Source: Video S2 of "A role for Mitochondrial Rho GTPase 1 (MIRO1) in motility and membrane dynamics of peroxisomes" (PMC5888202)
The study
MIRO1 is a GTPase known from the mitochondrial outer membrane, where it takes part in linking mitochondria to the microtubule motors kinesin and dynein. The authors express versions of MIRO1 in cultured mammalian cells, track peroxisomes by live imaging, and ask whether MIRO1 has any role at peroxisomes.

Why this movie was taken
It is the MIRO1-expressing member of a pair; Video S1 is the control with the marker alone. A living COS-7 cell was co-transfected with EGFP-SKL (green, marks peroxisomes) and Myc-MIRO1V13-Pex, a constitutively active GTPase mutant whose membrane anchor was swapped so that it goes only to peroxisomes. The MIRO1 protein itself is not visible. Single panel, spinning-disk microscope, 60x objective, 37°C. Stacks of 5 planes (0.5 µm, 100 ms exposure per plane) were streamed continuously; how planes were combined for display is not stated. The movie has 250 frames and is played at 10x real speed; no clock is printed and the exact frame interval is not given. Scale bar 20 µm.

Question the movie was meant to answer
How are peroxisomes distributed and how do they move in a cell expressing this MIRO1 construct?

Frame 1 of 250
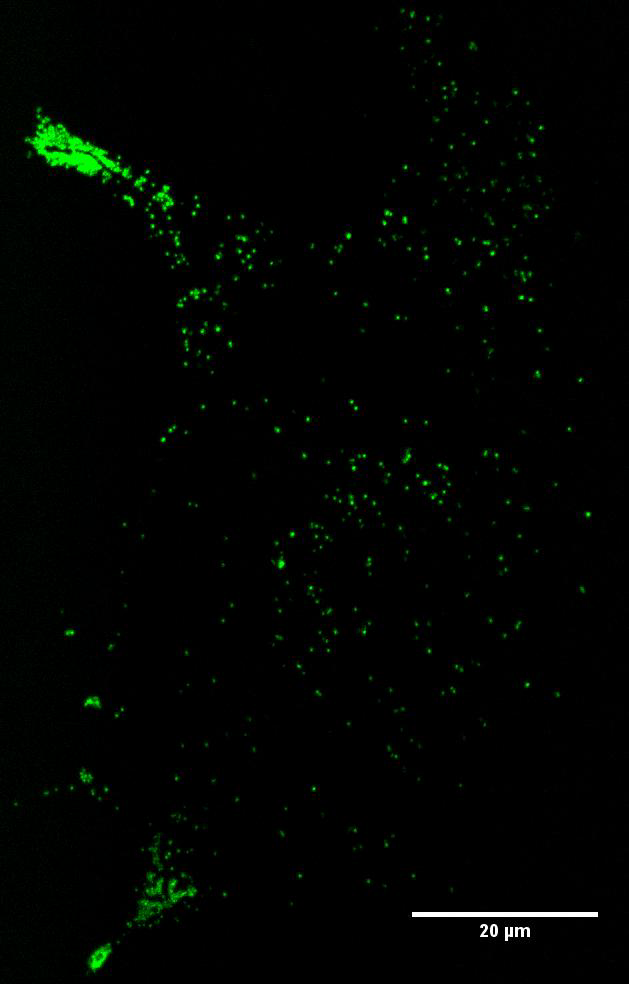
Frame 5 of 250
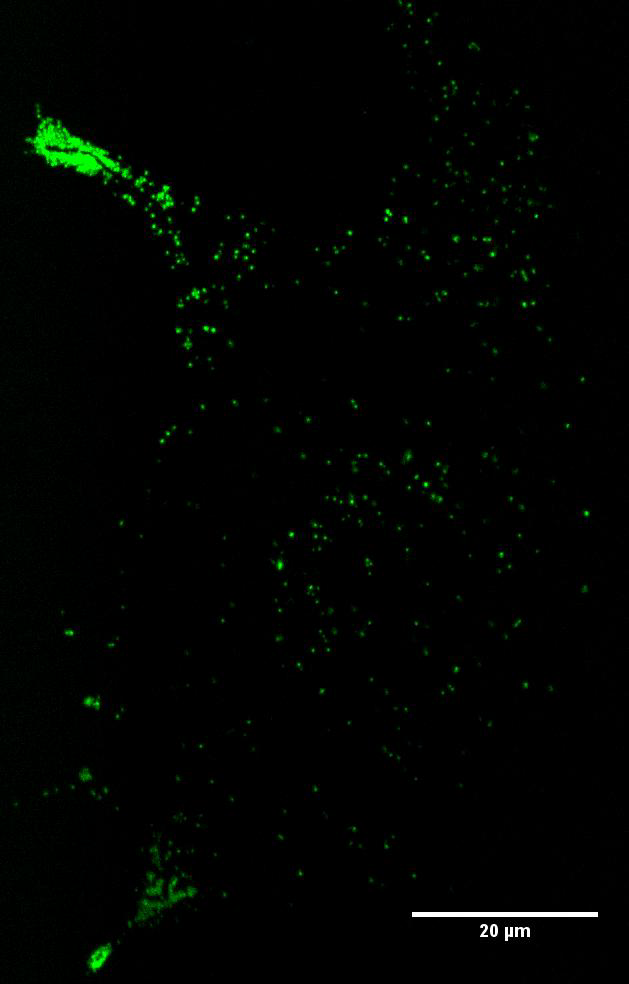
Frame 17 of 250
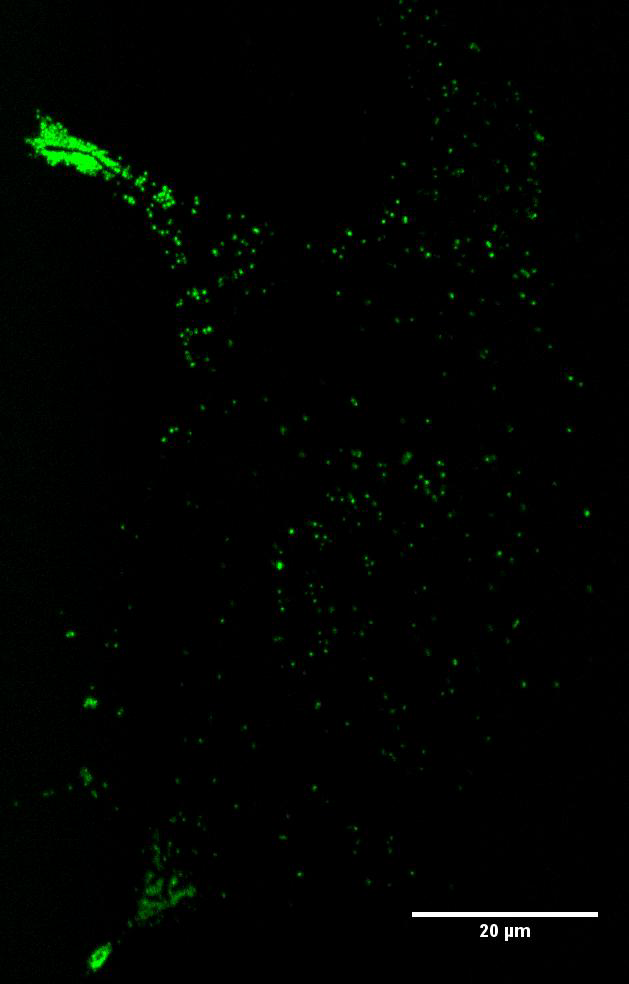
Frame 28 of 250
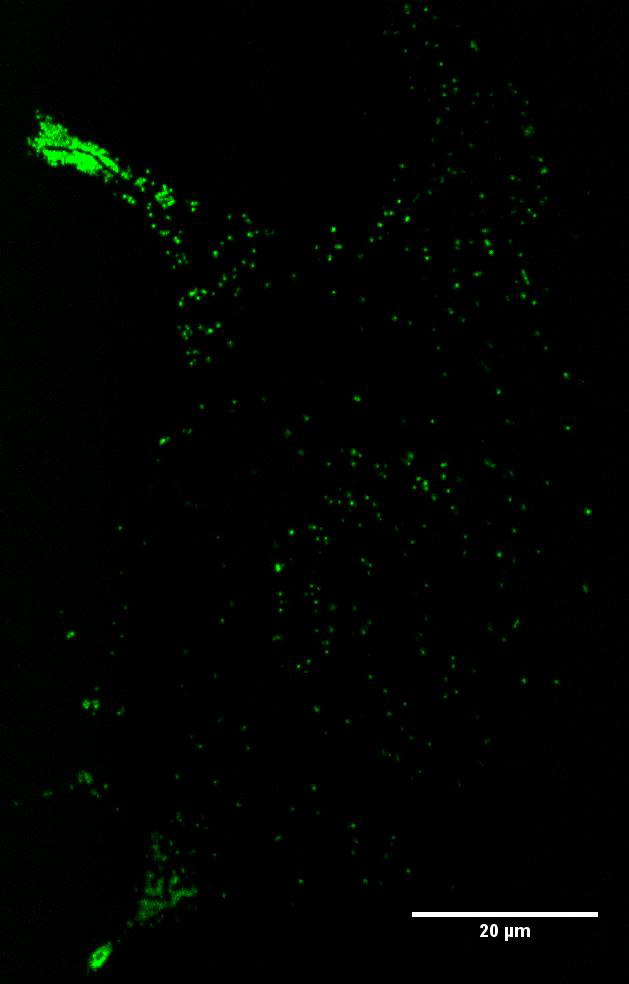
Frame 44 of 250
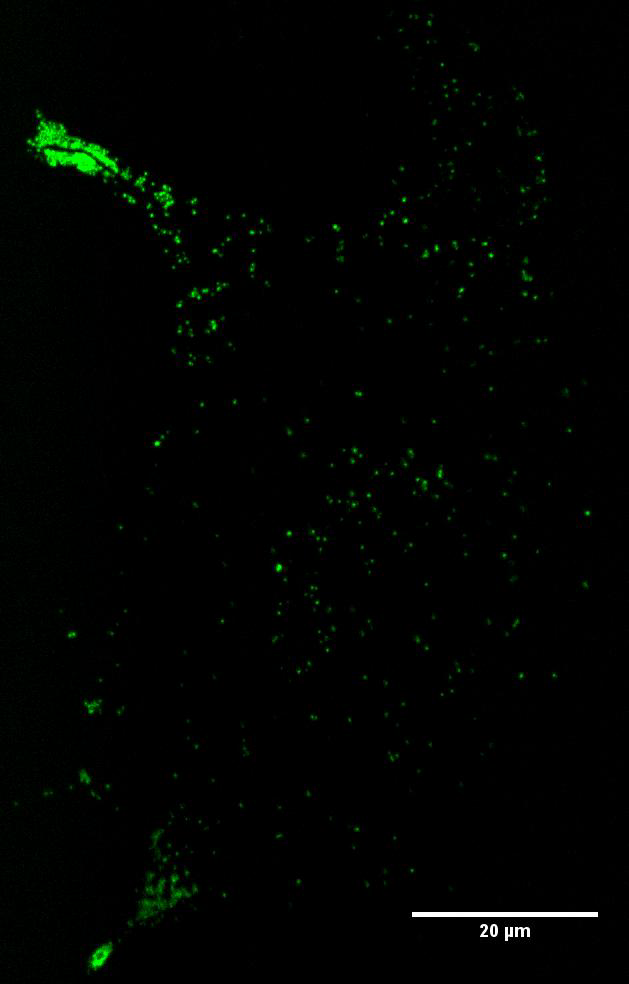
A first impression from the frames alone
Peroxisome-free curved channel persists through the packed tip and seems to continue into the stalk as a gap between two files. Seen: a thin dark curve divides the pack in every close-up. Its ends fill and reopen and peroxisomes sometimes bridge it (around frame 198), yet it re-forms in the same place. Toward the stalk, puncta often lie in an upper and a lower file with an empty line between them, as if the same excluded zone continued (early frames and 193-250). A gap made by random crowding should move around over about 2 min, while this one keeps its course. Inference: a long structure such as a microtubule or actin bundle, an elongated mitochondrion, ER, or a membrane fold between two adjoining processes occupies the line, and peroxisomes pack on both sides of it. A mitochondrion is plausible because endogenous MIRO1 could bring mitochondria to the same tip.

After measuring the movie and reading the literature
Lasting dark channel through packed peroxisome tip
In one packed extension tip of one cell (1 of the 3 packs in the movie), a thin curved strip about 0.2–0.5 µm wide stays nearly free of peroxisomes for the whole movie (at least about 2 minutes); what, if anything, fills it was not imaged.

One long dark channel was found, in 1 of 3 packs of one cell. What fills it is untested: there is no second label and the planes are combined. A random-packing simulation failed to match the real density and so does not exclude chance.

The COS-7 cell in Video S2 expresses active, peroxisome-targeted MIRO1, and peroxisomes crowd into extension tips, as the paper reports. The dark curve through the largest pack is real. After drift correction it runs about 6.7 µm, with centre brightness about 0.2–0.5 of its flanks; individual segments are open in 70–100% of frames. Allowing for blur, the marker-free strip is about 0.2–0.5 µm wide. It is the only sizeable lasting void in the pack: 235 px² against 8 px². It persists once bleaching ends display saturation.

It is not fixed. Its mean position is steady to 0.2 px, but segments drift by up to about 4 px, near its own width. Its distal end fills by about 1 µm and two bridges form. A stricter single-frame measure gives a longest void of 15–73 px.

The claimed continuation into the stalk was not confirmed. The lower file almost vanishes, and where it reappears the groups are 1.9–2.6 µm apart.

The reader argued that chance crowding would wander. That is weak: pack texture outside the channel still correlates about 0.5 after 80 frames. In favour of a structure, nothing else in the pack compares, the walls shift together over the movie and the line does not follow the pack outline. Against it, short-term wall movements agree only weakly where the gap is wide, and agreement in the narrow half is forced by blur. I put some structure or boundary at about 80%, a thin mitochondrion at about 35%, a filament bundle or membrane fold at about 20% each, chance at about 18%.

A second pack has a round lasting hole, often open on one side, and the third has no channel. None of four other movies has a packed tip.

The paper does not mention the channel in the text read or in Figs 1, 2, S1 and S2. The nearest other paper opened, PMC9615026, describes Miro1-driven peripheral peroxisomes without internal voids in the passages read. What is new is one unreported line in one pack, with an ordinary likely cause. A mitochondrial and tubulin co-label of such tips would decide it.

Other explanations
1) Microtubule or actin bundle: about 20%. For: lengthwise course; accumulation needs microtubules and Fig S2A shows a tubulin-positive extension with peroxisomes. Against: MIRO1 peroxisomes should bind microtubules; a single microtubule is far too thin; Fig S2A resolves no peroxisome-free core. No test possible here.
2) Membrane fold or cleft between two adjoining processes: about 20%. For: clears every plane; opens at the base. Against: blind distal end that fills; two bridges. Crossing was not tracked and projection could mimic a bridge.
3) Chance void kept by slow packing: about 18%. For: pack texture outside the channel still correlates 0.43–0.53 after 80 frames, so the reader's premise that a random gap would move is weak; the simulation did not exclude it. Against: 235 px² against 8 px² for the next lasting void.
4) ER sheet, vacuole or other organelle: about 5%. No evidence either way.
5) Display, compression or registration artefact: about 2%. Present in raw single frames and after saturation ends.

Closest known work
Nearest: PMC5888202 (source; opened). Same: MIRO1-Pex packs peroxisomes into COS-7 tips, microtubule-dependent. Left as new: one lasting peroxisome-free line inside one such pack.
PMC9615026 (opened, passages): PEX3-Miro1 with TRAK1 and KIF5C sends peroxisomes to the COS-7 periphery and to growth cones; no internal void in the passages read.
PMC6284566 (opened, passages): commentary; notes similar accumulations in an inducible kinesin-cargo assay; no void.
PMC7001505 (opened, passages): Miro loss leaves distribution unchanged; no packed tips.
Six searches gave no report of such a channel. Okumoto et al. and the inducible-cargo paper were not found or opened, so absence in print is limited to these searches.

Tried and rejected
First path trace ran outside the pack; its lateral and width numbers were discarded and replaced. Random-void simulation: not density-matched; its runs gave voids as long as the real median in 23–100% of cases, though all were sparser than the real pack, so it does not support the structure reading. Stalk continuity: measured and rejected. Rigid-body reading of constant width: weakened by the blur floor and by low short-term wall correlation. Kymographs along the channel: mostly stationary, no clear directed transport. Replication: 1 of 3 packs in S2, none of 4 other movies testable.

